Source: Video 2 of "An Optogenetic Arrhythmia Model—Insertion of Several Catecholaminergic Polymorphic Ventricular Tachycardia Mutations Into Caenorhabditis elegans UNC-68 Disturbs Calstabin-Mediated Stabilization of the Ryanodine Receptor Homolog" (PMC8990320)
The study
The authors use CRISPR-Cas9 to insert mutations linked to a human inherited heart arrhythmia (CPVT) into the C. elegans genes unc-68 (ryanodine receptor, an intracellular calcium release channel) and csq-1 (calsequestrin). They use the pharynx, the worm's rhythmically pumping feeding organ, as a stand-in for heart muscle.

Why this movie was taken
It belongs to the baseline tests, without light pacing. A young adult carrying unc-68(S2378L), equivalent to human RyR2-S2246L, moves freely on an agar dish seeded with E. coli OP50-1. Video 1 is the matching wild-type allele control (strain ZX1662, with channelrhodopsin-2 in pharyngeal muscle); the exact strain in this movie is not stated. Single panel, ordinary colour camera video; no fluorescent reporter is imaged. The dish was moved by hand to keep the animal in view, so background shifts can be stage movement. Pumps were counted by eye, over 20 s, as movements of the grinder, in the terminal bulb of the pharynx. Many frames appear duplicated (592 frames). Frame interval and scale are not given.

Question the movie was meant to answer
How does the pharynx of this mutant pump spontaneously on food, compared with the wild-type allele?

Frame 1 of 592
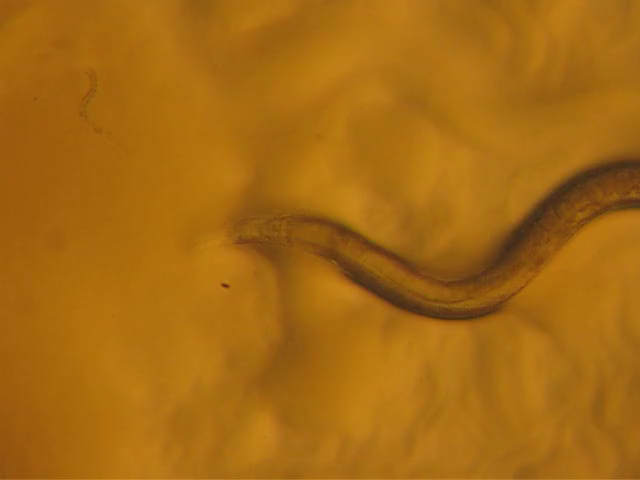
The pharynx is a small neuromuscular pump between mouth and intestine. The corpus and anterior isthmus draw bacteria in, and the terminal bulb crushes them with its grinder. In wild-type adults on food, serotonin-stimulated cholinergic MC neurons drive about four pumps per second. Each pump is a muscle action potential in which calcium enters through voltage-gated channels, chiefly the L-type channel EGL-19, and UNC-68 can add calcium from the sarcoplasmic reticulum. Repolarisation and calcium re-uptake then relax the muscle.

S2378L sits in this release channel. The equivalent human mutation is thought to make RyR2 open too readily, so store leak could disturb the rate or regularity of pumping. The test here is whether it does so at the natural feeding rhythm, without light pacing.

The animal holds a smooth S-shaped bend, so its body-wall muscles, which also use UNC-68, can generate alternating dorsal and ventral contraction; it is not limp or coiled. A pale line inside the first bend is probably gut lumen. One tapered, translucent end is in view, but neither pharyngeal bulbs nor a grinder can be made out, so I cannot firmly call it head or tail. A single frame also gives no pumping rate.

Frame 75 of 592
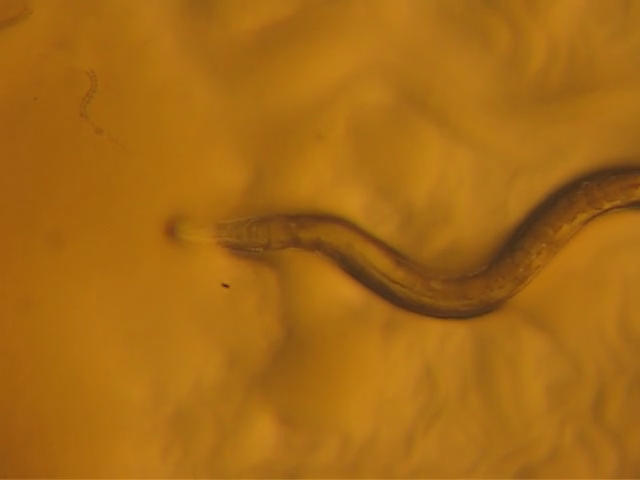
The free end now looks like the head. Its tip is blunt rather than drawn out like a hermaphrodite's whip-shaped tail, and it reaches forward, withdraws or drops partly from view, then extends again, finally well ahead of the sharply focused neck. This probably reflects exploratory head movement: head motor neurons drive small muscle groups partly independently of the body wave. The tip's blur suggests it is raised or tilted out of the focal plane, so some of its apparent lengthening may be reorientation.

Behind it, the body creeps slightly forward while its bends stay nearly fixed against the stationary substrate, as expected when a worm slides along its own track. The mutant's body-wall muscles therefore still support coordinated posture and slow movement.

The neck shows fine transverse lines. The clearest one is carried forward with the tissue, so it is probably an internal boundary, such as the rear of the pharynx against the intestine. No grinder can be resolved ahead of it yet, so any effect of S2378L on pumping remains unreadable here.

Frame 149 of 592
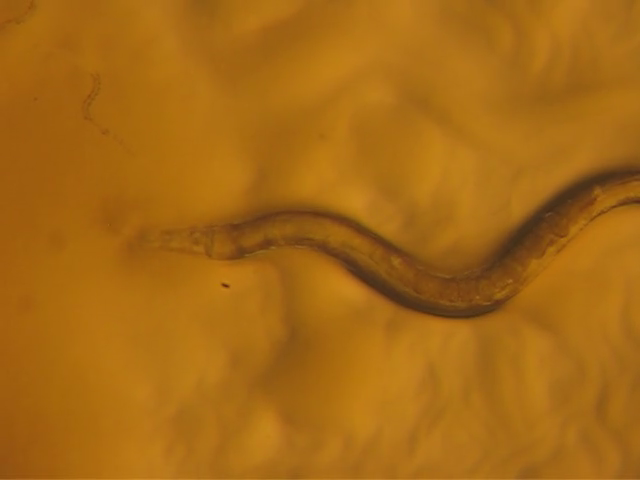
The head now swings to one side, straightens, swings to the other and partly straightens again, while the body creeps forward past the stationary substrate along its existing bends. Head motor neurons are probably shortening opposing neck muscles in alternation. The mutant's body-wall muscles can therefore contract and relax in sequence, although this says nothing direct about UNC-68 calcium release in the pharynx.

The forward slide also brings the anterior anatomy into clearer view. A pale, translucent head meets the trunk at a sharp transverse boundary that travels with the animal and persists as the head bends. This is probably the rear of the pharynx, where the terminal bulb meets the intestine.

A small dark spot emerges just ahead of that boundary, where the grinder should lie. Over the last thirty or so frames it can be followed, and it drifts slowly with the neck but makes no regular back-and-forth stroke. In the wild-type control movie the matching spot strokes about once every five to six frames. The mutant pharynx is therefore probably not pumping at that rate here, although small, slow or isolated strokes could escape notice.

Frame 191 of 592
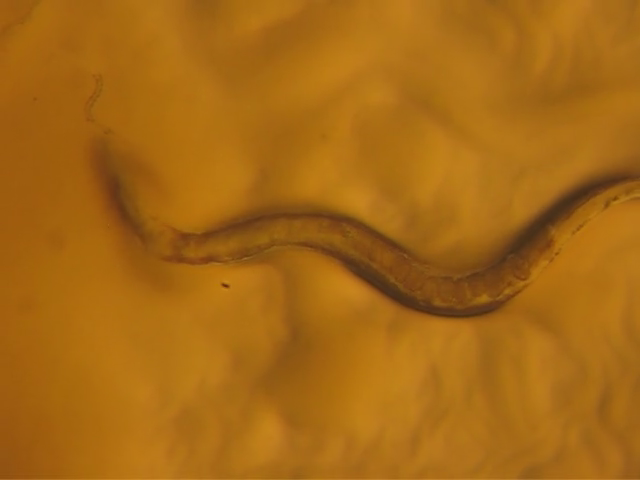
The head muscles now make one sustained bend to one side, and this probably begins the next body wave. The tip hooks sideways first. The curvature then spreads back into the neck as the bend broadens, while the trunk slides forward by roughly a body width past stationary substrate marks and keeps its existing bends. Unlike the earlier side-to-side swings, this bend is held and joins forward travel, consistent with motor circuits passing curvature backward, perhaps aided by stretch feedback. The mutant can therefore sustain neck contraction as well as alternate it.

Just behind the sharp transverse line, a pale, rounded region ends at a darker band. This is probably the first part of the intestine, paler than the granule-rich gut behind it, with the terminal bulb and grinder still ahead of the line. The dark grinder spot holds its place there until the neck turns and blurs, through rotation or tilt. No regular grinder stroke appears before it is lost, and pumping after that cannot be judged.

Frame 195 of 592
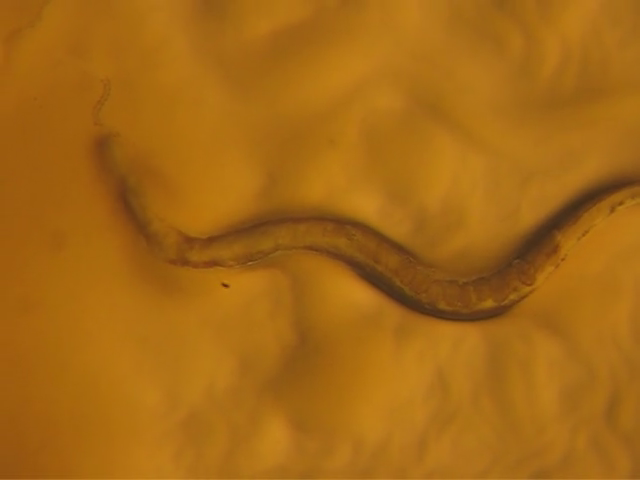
The worm holds its posture with almost no active change. The neck muscles keep the sustained bend, and the body wave does not visibly advance, suggesting steady motor output over this short interval. Head, bends and trunk shift together by a small distance, and so does the squiggly mark beside the tip. This looks like the dish being moved rather than crawling or reversal, because sliding would carry tissue through the bends. The nearby dark speck stays put and may lie in the optics, so forward travel I judged against it is less certain.

Mid-body, a row of boxy compartments with pale borders, ending in a rounded one, keeps its order. These are probably oocytes or embryos, as expected in a young adult hermaphrodite, with the gut pressed alongside.

The pharynx is still blurred and no grinder stroke is resolved. Brief stillness here cannot be read as a pause in pumping or an effect of S2378L.

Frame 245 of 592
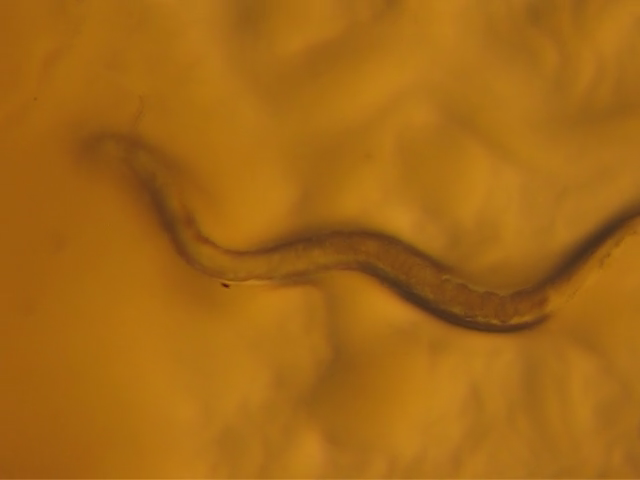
The worm resumes forward crawling after a short continued pause, passing its tissues through bends that stay nearly fixed relative to the substrate. The row of probable oocytes or embryos slides from the rear flank of the mid-body bend into its trough, while that bend keeps pace with the squiggly mark as the dish shifts. Relative to that mark, the animal gains more than a body width. Each trunk region must therefore change curvature as it advances, probably through cholinergic excitation of muscle on one side and GABAergic relaxation of the other.

The head passes the mark and its tip hooks opposite to the held neck bend, probably starting the next half-wave. The fixed dark speck now clearly belongs to the optics, not the substrate.

Body-wall muscle thus supports propulsion in this mutant, but the blurred pharynx shows no grinder stroke. Pumping and locomotion are controlled largely separately, so crawling cannot stand in for pharyngeal rhythm.

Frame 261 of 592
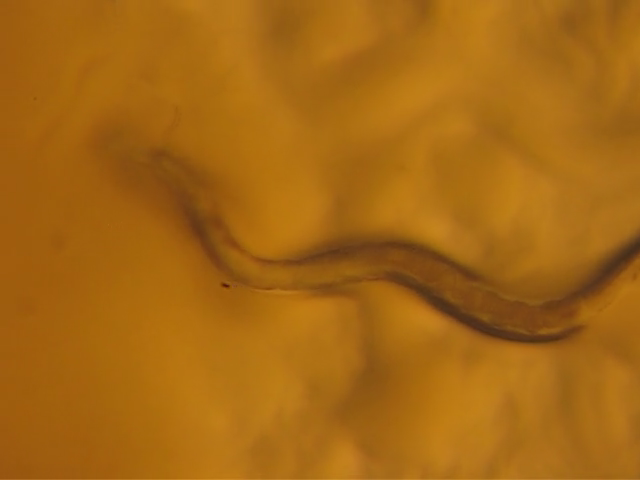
The worm stops crawling, while the head alone keeps moving. Its trunk bends, the row of probable eggs and the squiggly mark all shift together, so the dish moved and the animal made almost no headway. The head tip first leaves its hook and swings toward the opposite side, becoming a faint smear. Head motor neurons are probably relaxing one set of neck muscles and shortening the other, without a wave passing into the trunk. Some of the smear may come from the tip lifting out of focus.

While sharp, the mid-body row shows closely packed, wall-to-wall compartments without clear eggshells, which favours oocytes in the proximal gonad over embryos. Their later loss of detail affects the neighbouring tissue too, so it is a focus change, not a change in the gonad.

The pharynx stays blurred, so this pause cannot tell us whether it is pumping or how S2378L affects its rhythm.

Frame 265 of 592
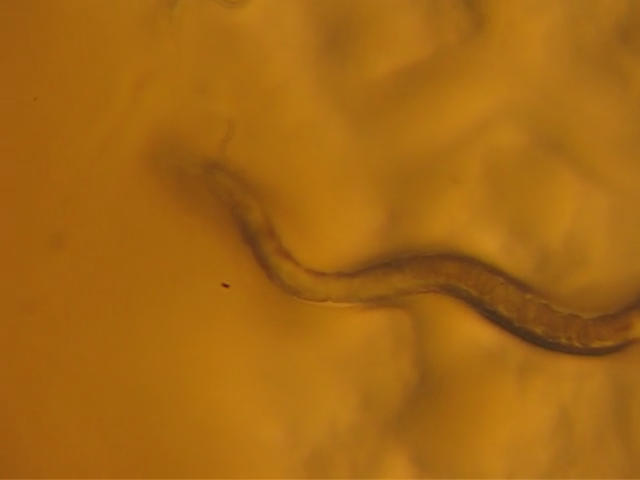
The worm stays paused, and now the head is still too. Head, trunk bends and the squiggly mark beside the head all shift together as the dish moves, and the spacing between mark, neck and faint tip hardly changes. No new head swing or body wave starts. The bends could be held by low, steady muscle tone, but the surface film and the worm's own groove also resist straightening, so a held posture alone does not show sustained contraction or calcium release.

In the trunk, the closely packed compartments become distinct again in the same order and in the same bend. Their return supports a focus change as the cause of their earlier fading, and their single-file stacking still fits proximal oocytes, though intestinal folds could add some borders.

Pale and dark patches in the neck keep their arrangement, but no grinder stroke is resolved, so the effect of S2378L on pumping remains unread.

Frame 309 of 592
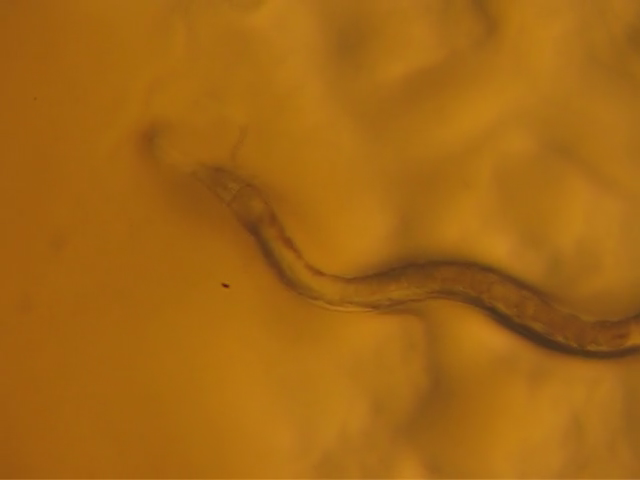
The worm stays paused, but its head bends again: the tip hooks to one side early in the interval, is lost while the whole animal goes out of focus, and is hooked the same way at the end. Head motor neurons are probably shortening a small group of muscles near the nose. No body wave follows, since trunk, gonad and squiggly mark shift together with the dish, so head exploration is again separated from propulsion.

Refocusing, rather than any change in the tissue, blurs the animal and then brings out the neck's anatomy. A rounded, pale body now sits behind a curved transverse line, with paler triangular spaces ahead of it. The line lies about four neck widths behind the nose, and in the wild-type control the front of the intestine lies at a similar distance. The line is therefore probably the front of the intestine, the rounded body behind it the first gut segment, and the pale spaces ahead of it the terminal bulb around the grinder.

The bulb is sharp too briefly here to separate a grinder stroke from focus change, so S2378L pumping cannot be read.

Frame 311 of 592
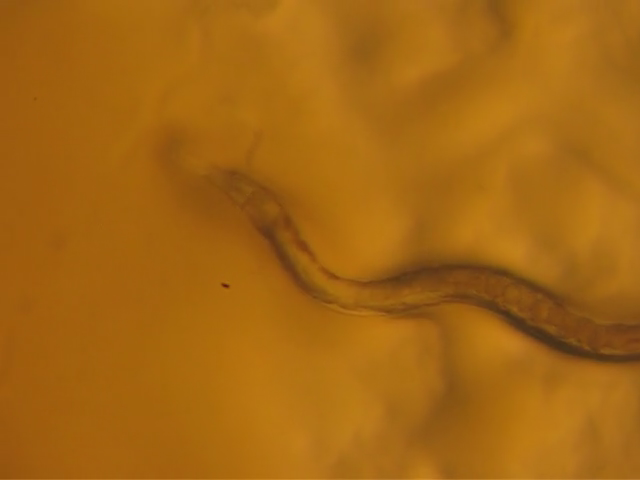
The worm stays paused over this very short interval, with no visible change in posture. The head hook, neck, trunk bends and gonad all shift together with the squiggly mark and with the surface edge that meets the body behind the first bend. The dish therefore moved while the animal stayed in place: crawling would slide tissue past that edge, and a new body wave would change the spacing of the bends. The nose is slightly fainter but keeps its hook, so this is probably a small focus change or motion blur rather than neck-muscle relaxation.

The probable terminal bulb also keeps its form, with the curved line at its rear and pale spaces inside it. A dark patch begins to show between them, where the grinder should lie, but no stroke of the plates can be distinguished from the overall softening. A few neighbouring frames may cover only part of a pump cycle or the gap between pumps, so this apparent stillness is not evidence of a skipped pump or an S2378L defect.

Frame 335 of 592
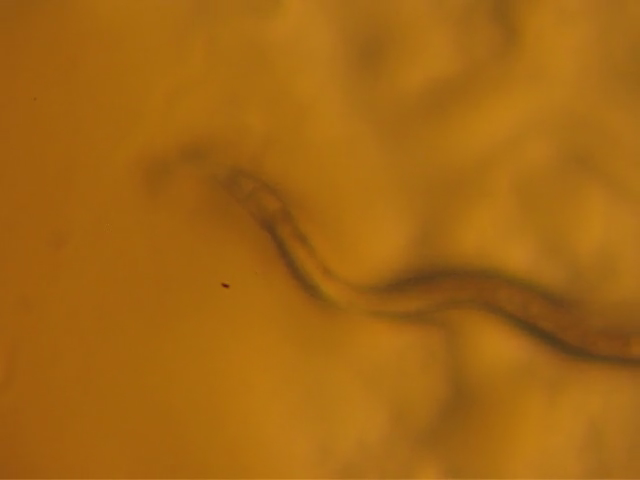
The worm stays paused but reverses its head bend, probably as head motor neurons relax the muscles holding the previous hook and shorten those on the opposite side. The nose first keeps its hook, then uncurls and swings across until the head and front of the neck form one arch in the other direction. No wave enters the trunk: its bends and the edge touching the body shift together by a small amount, so this is again exploration without headway. The turnover shows that this mutant's neck muscles can release a held bend as well as make one.

The first half of the interval also gives one of the sharpest views of the terminal bulb, which lies just ahead of the curved line. A dark central spot, probably the grinder, sits between pale spaces and stays put for about fifteen frames, with the trunk at rest. In the wild-type control a stroke recurs every five to six frames, so two or three would be expected; none of that regular kind is seen. The pharynx is probably quiet in this short window, or moving its plates too little to resolve.

Later the trunk and gonad soften while the nose becomes slightly darker. The focus has probably moved toward the head's level, and the grinder is lost with it.

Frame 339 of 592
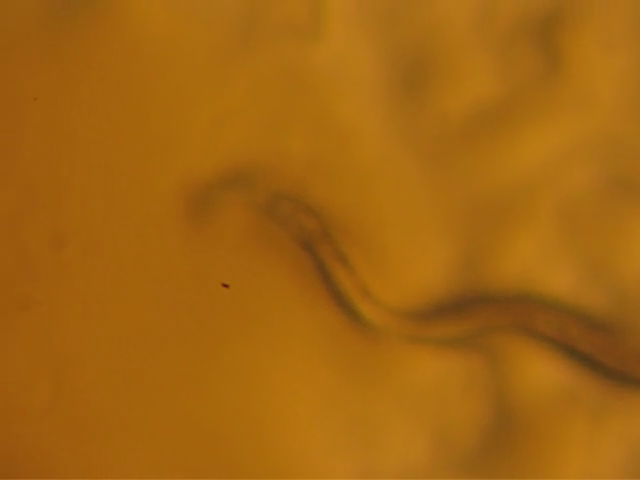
The worm stays paused and holds its newly reversed head bend, so the neck muscles that made the arch have not yet released it, and no wave passes backward. The nose may curl slightly further, but the change is small enough to include some tilt or refocusing. The trunk bends, the neck and the surface edge touching the body all shift together, so the dish moved and the animal made no headway.

The nose becomes a darker, more continuous arch while the probable terminal bulb softens. This extends the depth gradient suggested earlier: the nose probably lies farther from the trunk's focal level than the bulb does, as in a head lifted or tilted during exploration.

The pale spaces around the bulb fade gradually along with its borders. That fits loss of focus better than muscle closing the pharyngeal lumen, so it should not be counted as a pump, and it says nothing about the effect of S2378L on rhythm.

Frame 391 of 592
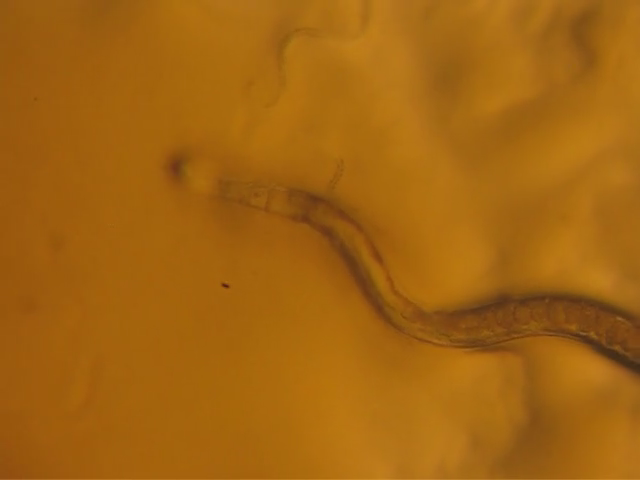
The worm releases its held head arch, then resumes slow forward crawling. The nose uncurls and the front of the neck straightens first, so the muscles on the inside of that arch have relaxed. Over roughly the second half of the interval, the neck's transverse line advances past the squiggly mark by somewhat less than a body width. The row of probable oocytes also moves forward past the surface edge touching the body. The trunk bends stay nearly fixed to the substrate, so tissue again slides through them, and the mutant's body-wall muscle can restart propulsion after a long pause.

The nose fades and returns darker, probably because it lifts or tilts during exploration. Recovery of the gonad outlines early on is refocusing.

The transverse line is now clear, with a pale triangular area and a small dark spot just ahead. This is probably the grinder inside the terminal bulb, with the line marking the front of the intestine. The spot's shape varies as the neck turns and sharpens, and no regular stroke can be separated from that, so the rate and rhythm of S2378L pumping remain unmeasured.

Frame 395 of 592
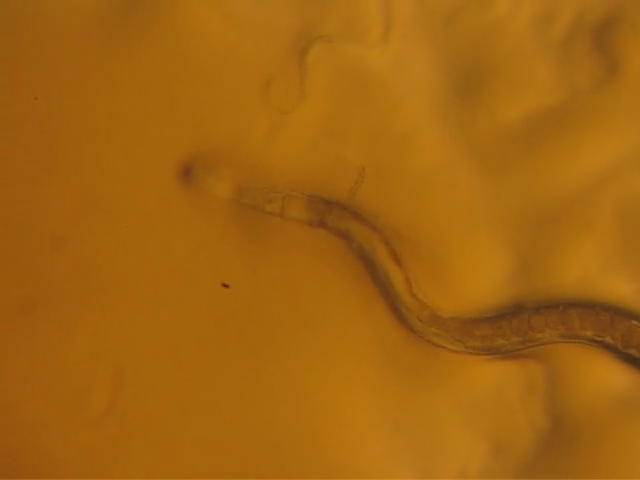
The worm probably keeps creeping forward, but only a little. Most of the displacement is the dish moving, as the squiggly mark, the surface edge and the trunk bends shift together. Relative to the mark, the neck's transverse line still gains a small fraction of a body width, and the nose gains slightly more, while the bends keep their place on the substrate. This fits the slow restart seen before: body-wall muscles pass tissue through existing bends, and no new head swing begins.

The small dark spot just ahead of the line, the candidate grinder, fades midway and then returns. That would be tempting to read as a stroke, because the grinder plates rotate as terminal bulb muscle contracts. However, nearby neck and gonad borders soften at the same moment, so motion blur or focus explains it at least as well. Its return does support a real structure inside the pharynx, but S2378L pumping rate and regularity remain unread.

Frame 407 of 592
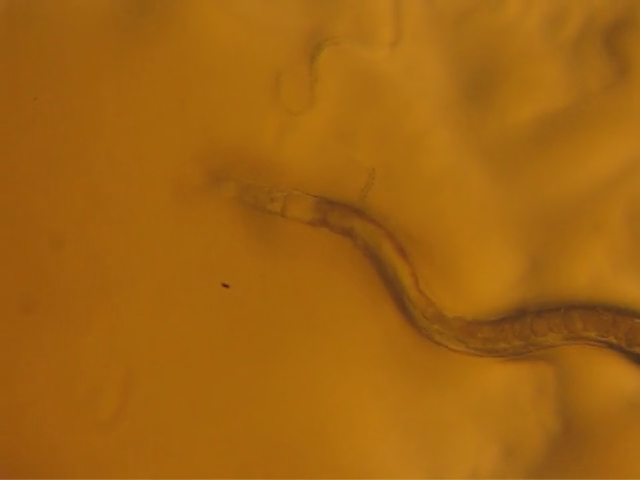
The worm keeps creeping forward while its head probably lifts or tilts. As the dish shifts, the neck's transverse line gains about a third of a body width on the squiggly mark, and the probable oocytes advance by a similar amount past the surface edge touching the trunk. The bends stay with the substrate, so body-wall muscles are still passing tissue through them, and the slow restart continues in this mutant.

The dark nose fades early and is then lost. A faint haze remains beside the front of the neck, but it may come from out-of-focus head or surface and need not be the nose. The neck stays legible and moves forward, so this is not whole-body withdrawal. Neck muscles are probably turning the nose out of the plane, though defocus alone could hide it.

The small dark spot ahead of the transverse line travels with the neck and is crisp, supporting a grinder inside the terminal bulb. It keeps its distance from the line over about a dozen frames. That is time for about two strokes at the wild-type control's pace, but too few frames to judge the rhythm of S2378L pumping.

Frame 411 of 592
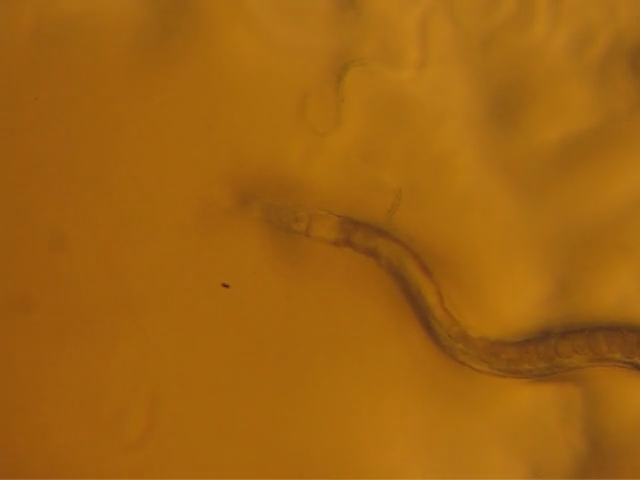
The worm barely advances over this short interval, so its slow crawl has nearly stalled or is too slow to resolve. The trunk bends, the surface edge touching the body and the squiggly mark all shift together as the dish moves. Relative to those marks, the neck's transverse line and the probable oocytes gain at most about a tenth of a body width, less than before. The head shows no new swing. Its nose still cannot be made out, and the faint haze beside the front of the neck does not locate it, as expected if the head is tilted out of the focal plane, although defocus alone would look the same.

The oocyte borders soften during the shift and sharpen again at the end, so this is blur and not gonad contraction. The small dark spot ahead of the transverse line, the probable grinder, also becomes less distinct over the same frames. A single fading during blur cannot be counted as a pump, so pumping rate and regularity in S2378L cannot be read from these few frames.

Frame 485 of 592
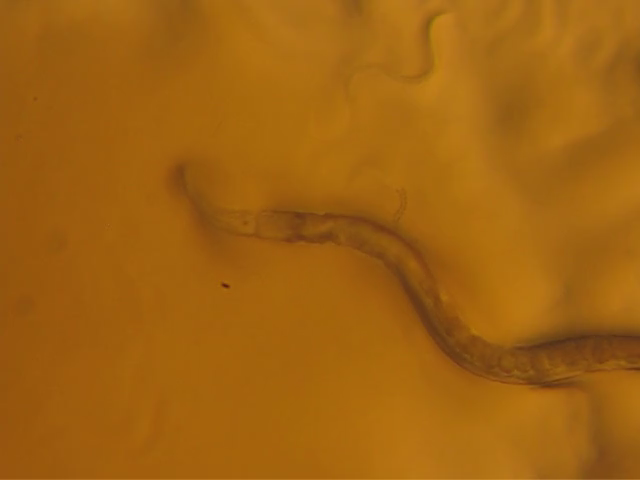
The worm stays nearly stationary through roughly the first half of this interval, then accelerates into forward crawling. Its neck's transverse line ends more than a body width farther past the small squiggly mark, and its probable oocytes also advance past the surface edge. The trunk bends stay nearly fixed, so body-wall muscles are again passing tissue through them.

The head moves before the trunk. A faint, pale tip first extends toward one side, then straightens and finally hooks darkly to the other as the neck straightens. Head motor neurons are probably switching between opposing neck muscles, and the last hook may begin the next half-wave.

The grinder spot lies just ahead of the line, with the gut behind, and while the worm is nearly still it can be followed for about 45 frames. It shifts slowly with the turning neck, by a small fraction of the neck's width, but makes no regular back-and-forth stroke. The wild-type control's grinder would make about eight in that time. So the mutant is probably not pumping at the control's rate here. Weak or isolated strokes are not excluded, and a behavioural pause would look the same as an effect of S2378L.

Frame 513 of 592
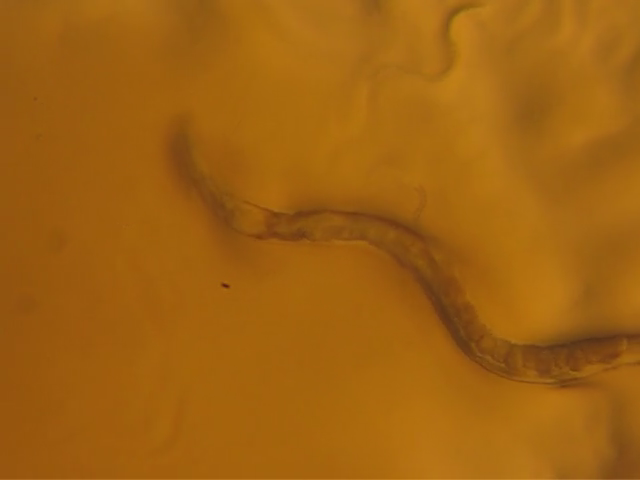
The worm crawls forward steadily, and its latest head hook now becomes the next body bend, as suggested at frame 485. The nose keeps curving the same way while the neck follows it, so the transverse line and the pale region behind it enter the turn. Motor circuits are probably recruiting muscle on the inside of the bend at successively more posterior levels, while opposing muscle relaxes. The neck gains more than a body width on the squiggly mark. The probable oocytes advance by a similar amount through a mid-body bend that stays with the substrate, so this is propulsion, with dish movement added late.

A paler zone comes into view behind the row of compartments. It could be the spermatheca or uterus, which would fit proximal oocytes in the anterior gonad arm.

The candidate grinder spot loses definition as the neck turns, probably through rotation or defocus. No repeated stroke is resolved, so vigorous crawling still leaves S2378L pumping rate and regularity unread.

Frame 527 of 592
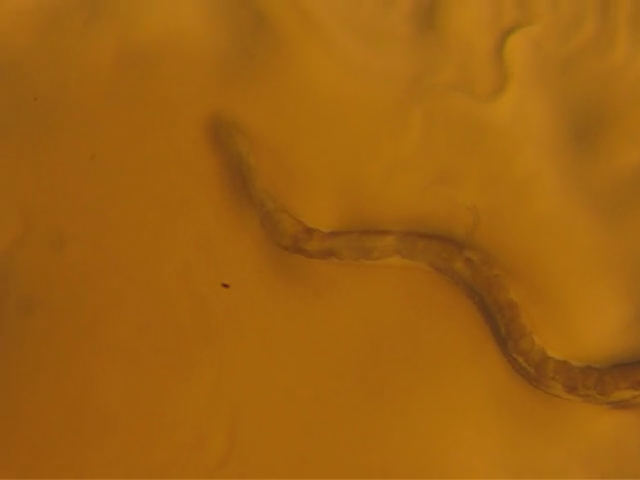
The worm keeps crawling forward while its head begins to release the last bend, so the next half-wave is probably starting at the nose before the previous one has travelled far. The tip still curves with the neck early on, then over the second half straightens and leans toward the opposite side. Neck muscles inside the old bend are probably relaxing as the opposing set shortens. Farther back, the pale neck region is now in the turn.

After allowing for dish movement, the neck and the probable oocytes gain roughly half a body width on the squiggly mark. The oocytes climb out of the mid-body trough while that bend stays with the substrate. This mutant's body-wall muscle can therefore keep a front-to-back rhythm going, at least over this short stretch.

The pale region between the transverse line and the darker gut turns as a unit, which fits the first segment of the intestine just behind the terminal bulb. The bulb itself lies ahead of the line in the blurred part of the turn, so its grinder cannot be followed and S2378L pumping remains unread.

